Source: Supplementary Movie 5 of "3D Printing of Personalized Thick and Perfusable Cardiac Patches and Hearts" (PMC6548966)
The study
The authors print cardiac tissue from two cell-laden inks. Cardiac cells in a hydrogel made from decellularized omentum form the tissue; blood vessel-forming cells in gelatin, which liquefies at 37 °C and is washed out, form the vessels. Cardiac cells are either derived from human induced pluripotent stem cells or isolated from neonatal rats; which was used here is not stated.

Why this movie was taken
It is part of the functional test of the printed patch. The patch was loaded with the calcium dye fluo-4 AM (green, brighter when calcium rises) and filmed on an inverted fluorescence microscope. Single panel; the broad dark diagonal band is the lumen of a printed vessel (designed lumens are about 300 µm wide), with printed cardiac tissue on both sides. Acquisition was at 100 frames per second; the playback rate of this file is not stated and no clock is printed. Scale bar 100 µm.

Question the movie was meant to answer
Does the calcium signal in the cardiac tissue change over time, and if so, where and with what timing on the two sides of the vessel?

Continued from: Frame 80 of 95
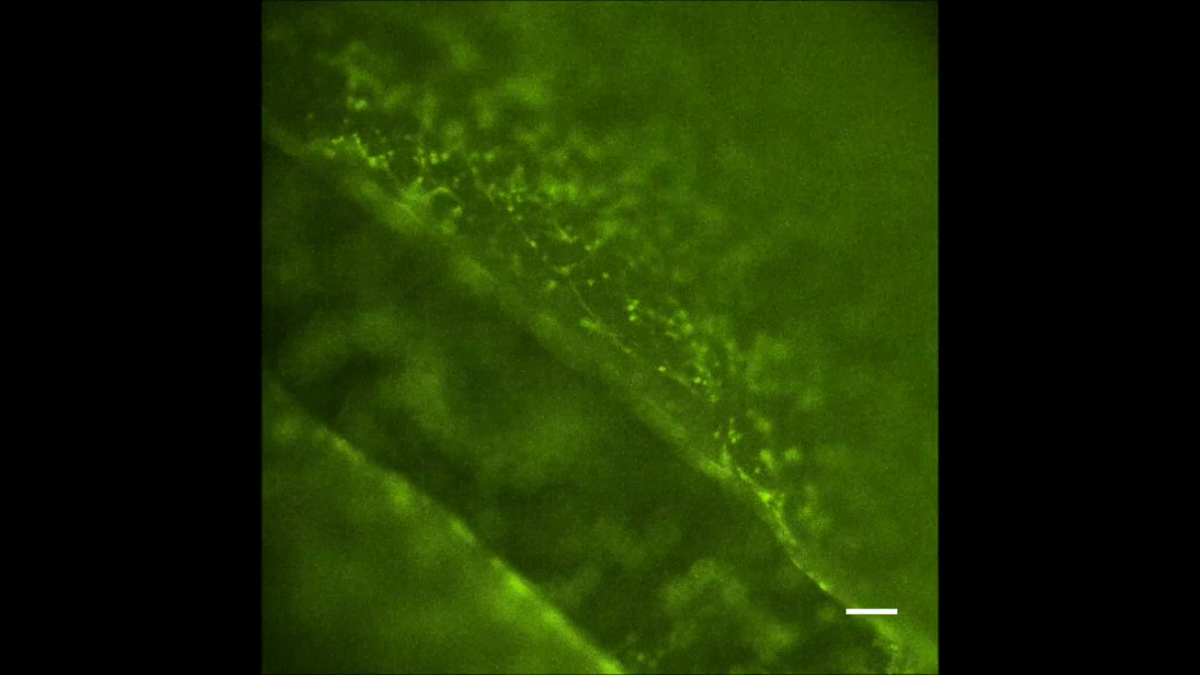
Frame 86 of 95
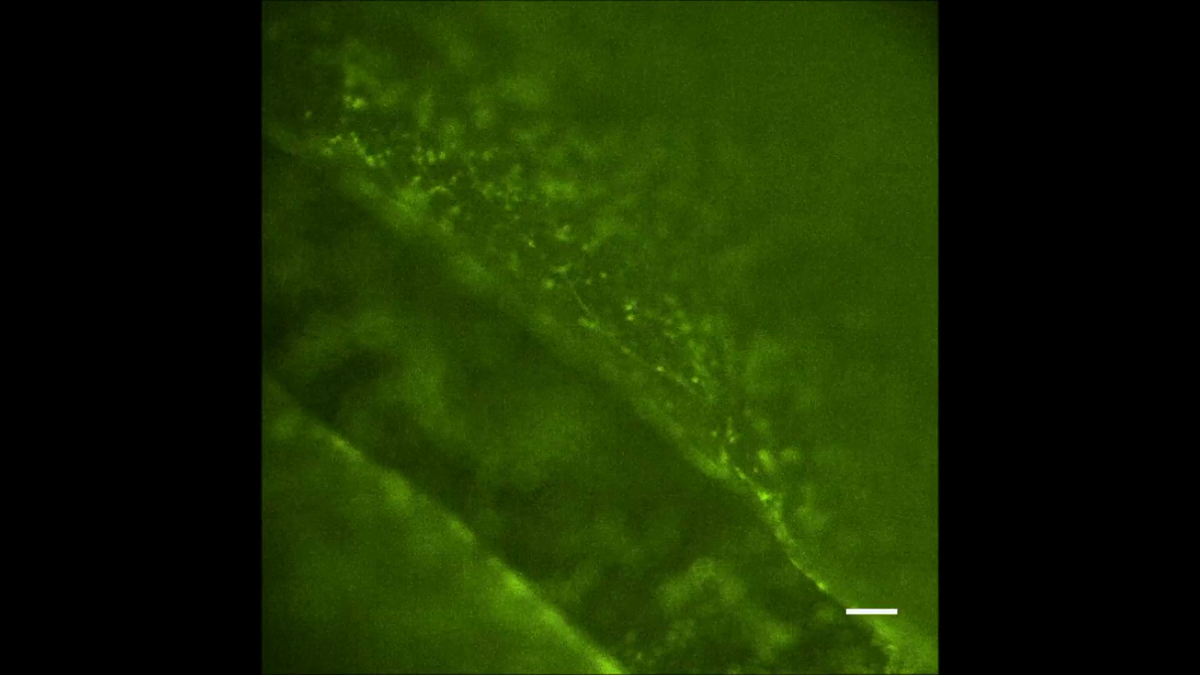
Calcium clearance from the third beat has now spread to both banks. Fluo-4 keeps falling in the cell-rich tissue away from the vessel. The opposite rim and the tissue behind it, nearly steady until now, also dim, with the blurred lumen patches fading less. The first beat reached this stage at a similar delay, about 11–17 frames after onset, so the later-firing bank again seems to recover later. This time, however, its fall continues without the levelling-off that preceded the extra release after the first beat. The decline is spread over the whole interval rather than coming in one step.

The wall edge that stood out late in this beat fades while staying nearly in place. That favours a late calcium transient there over contraction carrying the edge into focus, although many small wall cells also blur.

Wall cells drift only about 5 µm further, partly along the vessel, with no clear recoil. Crossbridge tension probably still holds the patch displaced while SERCA and the sodium–calcium exchanger lower calcium.

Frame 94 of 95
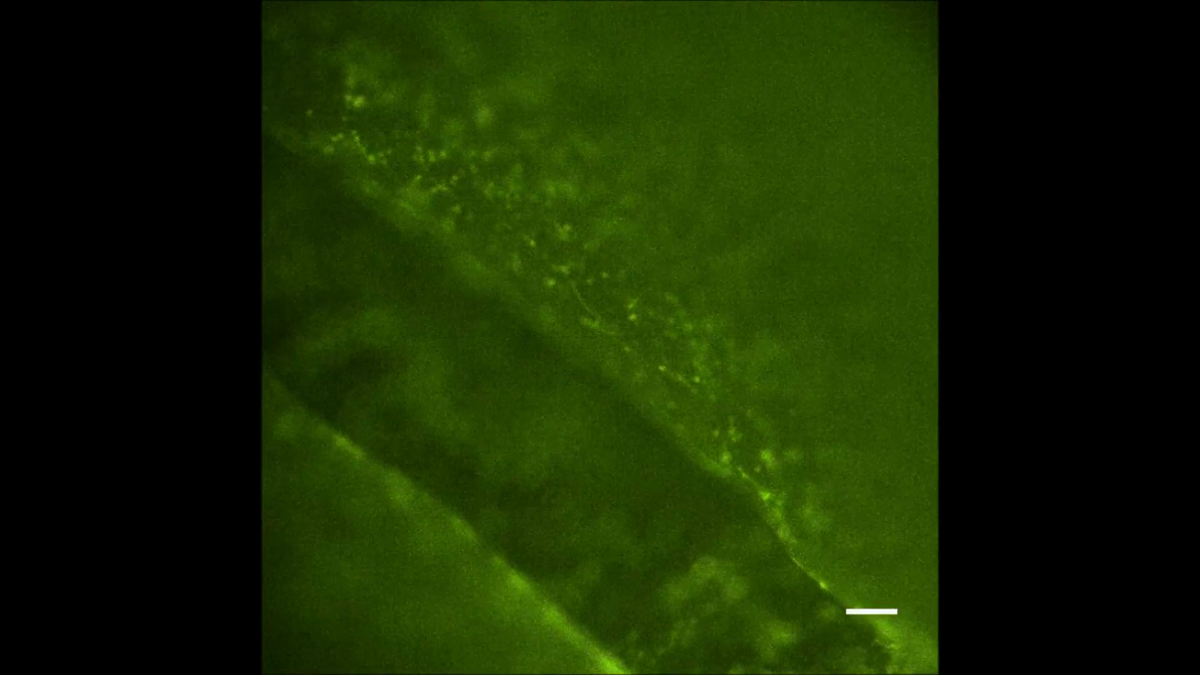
The cardiomyocytes on both banks keep clearing calcium after the third beat, presumably as SERCA and the sodium–calcium exchanger remove what was released. Fluo-4 fades gradually along the middle wall strip and its upper end, along the opposite rim and the tissue behind it, and in the blurred patches in mid-lumen. Tissue far from the vessel dims less, as expected where the beat began and recovery is more advanced. The clump near the lumen's lower end changes little, so it probably contains more inactive or dye-rich cells than beating muscle. The opposite bank falls without any new rise, so the extra release seen after the first beat does not recur at the same delay here.

Several wall cells and the opposite rim shift a few micrometres back, opposite to the contraction. This could be the start of elastic recoil as crossbridges detach, but slow sliding of similar size occurred without any release.

No fourth release has begun. Only 25 frames have passed since the third upstroke, so at the earlier spacing of about 30 the next is not yet due.

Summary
Printed cardiomyocytes on both banks of the lumen release calcium with each excitation, then clear it more slowly, presumably through SERCA and sodium–calcium exchange. The patch rests through frame 7. Beats begin on the cell-rich bank at about frames 9, 39 and 69, about 0.3 s apart if every frame was kept, so one regular pacemaker or stimulus probably drives that bank. Each time, fluo-4 rises first away from the vessel and reaches the wall cells one or two frames later, with some of the wall edge later still. The opposite bank takes part in all three beats. It also releases calcium once on its own, at about frames 22–32, while the cell-rich bank and the lumen go on dimming. In beats one and three, clearance begins on the cell-rich bank and reaches the opposite bank later (frames 19–24 and 80–86); after beat two both recover nearly together.

Tissue on both sides shifts the same way after each release, probably because stronger muscle beyond the field pulls it. It never regains its starting position: by frame 94, wall cells and the opposite rim lie roughly 30 µm from where they began. Some slides of about 5 µm happen without any release in view (frames 57–68), so drift or outside muscle contributes. Full mechanical relaxation was not shown.

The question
The movie answers largely. Calcium clearly changes over time, in three beats of the cell-rich bank plus one extra release confined to the opposite bank. In beats one and three the cell-rich bank leads: the opposite rim lights zero to two frames later and the tissue behind it about two to four (frames 9–11 and 69–73), or up to about 40 ms if no frames were dropped. In beat two the opposite bank does not trail: its tissue starts to rise at about frame 38–39, with or just before the cell-rich bank, from a level still raised, and reaches nearly its first-beat peak. The order is fairly secure in beats one and three, but exact lags are not, because compression delays faint changes. The two banks are therefore not simply driven in a fixed sequence. Coupling through tissue around the channel is possible, but the opposite bank probably also has its own source of excitation or a second route.

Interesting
First, the opposite bank releases calcium between beats one and two. Tissue behind its rim stops recovering at about frame 22, and the rim brightens at frames 26–32, by about a quarter of its first-beat rise where it is brightest. I am fairly confident: the same window after beats two and three shows only decline, although the patch slides similarly. An independent pacemaker, re-entry around the channel or spontaneous sarcoplasmic reticulum release could cause it. Longer uncompressed recordings with a voltage dye, under pacing from each bank in turn, would separate these.

Second, an oval region about 200 µm across behind the wall brightens with its surroundings but only about half to two-thirds as much when each beat starts (frames 9, 39–40 and 69–70). It may hold fewer cells or muscle with weaker release. I am fairly sure it is real, as it recurs in all three beats. Staining the same site for troponin, connexin 43 and nuclei would tell.

Third, the tissue shifts with beats but does not fully return, perhaps because rapid beating leaves residual tension. Confidence is low, since drift contributes. Fixed beads on the dish, slower pacing and a myosin inhibitor such as blebbistatin would test this.

